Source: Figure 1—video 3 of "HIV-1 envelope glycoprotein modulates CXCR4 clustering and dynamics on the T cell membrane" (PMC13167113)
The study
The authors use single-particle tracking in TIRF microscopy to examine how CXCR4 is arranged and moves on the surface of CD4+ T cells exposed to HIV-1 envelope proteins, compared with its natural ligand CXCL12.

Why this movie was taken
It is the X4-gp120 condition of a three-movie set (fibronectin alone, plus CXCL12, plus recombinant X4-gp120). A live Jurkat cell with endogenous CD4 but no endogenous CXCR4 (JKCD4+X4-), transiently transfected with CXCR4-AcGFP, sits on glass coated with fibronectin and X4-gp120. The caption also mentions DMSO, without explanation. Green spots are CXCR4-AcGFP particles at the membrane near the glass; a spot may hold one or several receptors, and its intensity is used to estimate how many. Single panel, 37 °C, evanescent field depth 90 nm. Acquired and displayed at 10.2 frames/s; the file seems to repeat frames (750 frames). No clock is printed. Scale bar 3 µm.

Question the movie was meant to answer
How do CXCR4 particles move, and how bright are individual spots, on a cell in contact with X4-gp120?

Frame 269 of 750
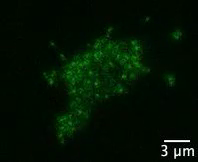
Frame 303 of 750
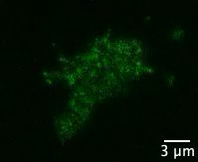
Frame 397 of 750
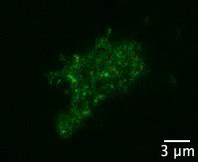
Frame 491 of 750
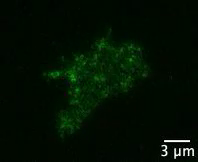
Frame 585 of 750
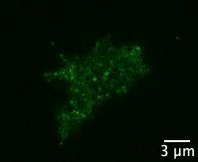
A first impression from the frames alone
A CXCR4 spot slides one way about 1.2 µm and then stops abruptly. Seen: the spot covers about 1.2 µm in about 2.4 s (roughly 0.5 µm/s) with little backtracking, then holds within about 0.2 µm. Known: resting CXCR4 at about 0.02 µm²/s would typically cover only about 0.4 µm in that time, without a fixed direction. Inference: an active carrier is likely. Either a vesicle on microtubules or cortex that then docks, or a receptor group dragged by actin or a membrane fold until a pit or glass-bound gp120 catches it. The speed seems high for slow cortical flow and suits motor transport. Standard tracking classes would split this track into 'directed' and 'immobile', and it might be read as ligand arrest although it may be trafficking. Successive different spots could mimic part of the path.

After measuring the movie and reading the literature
A receptor spot slides, then parks nearby
On the one cell shown, one bright patch of the receptor CXCR4 glided about 0.9 µm in one direction over 3 seconds before a still bright spot appeared 0.4 µm further on, and similar events on cells without the HIV protein suggest ordinary receptor traffic.

First, what could not be tested: whether the spot that stopped is the one that slid, and what carried it. Both need raw frames and markers.

T cells hold CXCR4 at their surface, where it diffuses, and in small membrane carriers that can be hauled along the cytoskeleton. A film taken close to the glass sees both. Did one spot, on one cell resting on HIV gp120, slide and then stop, and does gp120 matter?

The slide is real, as one event. Kymographs show a continuous bright ridge, and an unprompted linker found it repeatedly. It covers 0.91 µm in 3.0 s, 0.30 µm/s, shorter and slower than claimed. The clock needs correcting: 500 acquired frames appear spread over 750.

The abrupt stop is weaker. Between frames 443 and 445 signal vanishes at one place and appears 0.38 µm further on, a hop or a swap. The claimed 1.2 µm needs that jump. The new spot keeps within about 0.06 µm until 469, nearly disappears, then returns. The site stays among the brightest nearby to the film's end.

The motion looks directed. Brownian walkers matched its curve, distance and straightness together in at most 0.045% of simulations. Distance alone would not be unusual for a fast free receptor. Against this, the film as a whole has no excess of directed tracks: 4 of 69, versus 3 of 48 with frames shuffled.

A gp120-specific meaning is not supported. Slide-then-hold tracks number 2 of 69 here, 16 of 120 with CXCL12, 4 of 65 with gp120 particles, 1 of 183 with particles lacking Env, and 2 of 72 and 0 of 120 on fibronectin alone. With slightly looser linking the last becomes 5 of 134. These are single cells, so the CXCL12 excess is only a lead. There a bright body splits, and one half moves 1.5 µm and halts, the look of endosome traffic.

The paper plots a small directed class, largest with CXCL12, none visible in its particle experiments, and an upward-bending example from a resting cell. The passages read do not describe directed runs ending in arrest. CCR5 work tracked motion changes within tracks but saw almost no directed motion.

I conclude that this one spot probably made a short directed run and then parked or was replaced. Carrier, pit and gp120 capture are untested. The motif is ordinary and occurs without gp120.

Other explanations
1. Two objects: a moving spot fades as a fixed one brightens 0.38 µm away. About 25% for the stop (can combine with the above). For: one-step jump, later fade and recovery, crowded field. Against: simultaneous exchange, roughly on the path; linker joins them at the lower threshold.
2. Linking of unrelated spots for the slide itself. About 8%. For: shuffled frames give 3 directed tracks. Against: continuous kymograph ridge over more than 20 kept frames; shuffled frames gave 0 slide-then-hold here.
3. Plain diffusion picked by eye. About 7%. For: net distance alone is common at D 0.06 (P about 0.3), near the paper's free example, 0.059. Against: joint P above.
4. Membrane fold or cortical flow. About 10%. No steady shared shift, but signal nearby decorrelates fast (0.56, 0.48, 0.32), so very local flow is possible.
5. Capture by gp120 on the glass, or by a pit. About 8% for the stop. Similar events on fibronectin and CXCL12 show gp120 is not needed; pit untested.
6. Video coding. Under 5% for the slide; may add to single-frame jumps.

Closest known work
Nearest: PMC13167113 (source; opened): same data, with a directed class and a resting-cell example like this slide. Left as new: only the within-track order, run then halt, in a single event with an unproved link.
PMC9307273 (opened): CCR5 under TIRF with agonists and gp120; tracks cut into short pieces to find motion changes, Brownian/restricted switching, large immobile spots after agonist. Differs: other receptor, almost no directed motion (<0.5% in basal state).
PMC11383527 (opened): same group, CXCR4-AcGFP with CXCL12; large clusters mostly immobile; directed tracks not found in the passages read.
PMC9315926 (opened): same group, CXCR4 tracking; no match for directed diffusion, directed motion, superdiffusion or confined.
PMC4195697 (abstract opening only): insulin granules under TIRF, stationary, diffusive-like and directed.
PMC4648588 (abstract opening only): EGFR alternates free, confined and immobile, gathering in clathrin-coated pits.
PMC4071412 (abstract opening only): review of motor-driven endosomes.

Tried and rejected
Scale-bar text raised detection thresholds; a masked rerun failed and then succeeded. Its counts replace the earlier event counts: masking raised CXCL12 from 4 events to 16-17 and gave this movie 2 instead of 0. Counts still shift with linking distance (fibronectin Fig 1: 0 or 5). Brightness rank and all-spot width in a check include text and are not used. The first linker missed the target and is not used as a negative. Repeated frames could not be inspected directly. Seven searches gave no paper showing this exact sequence.

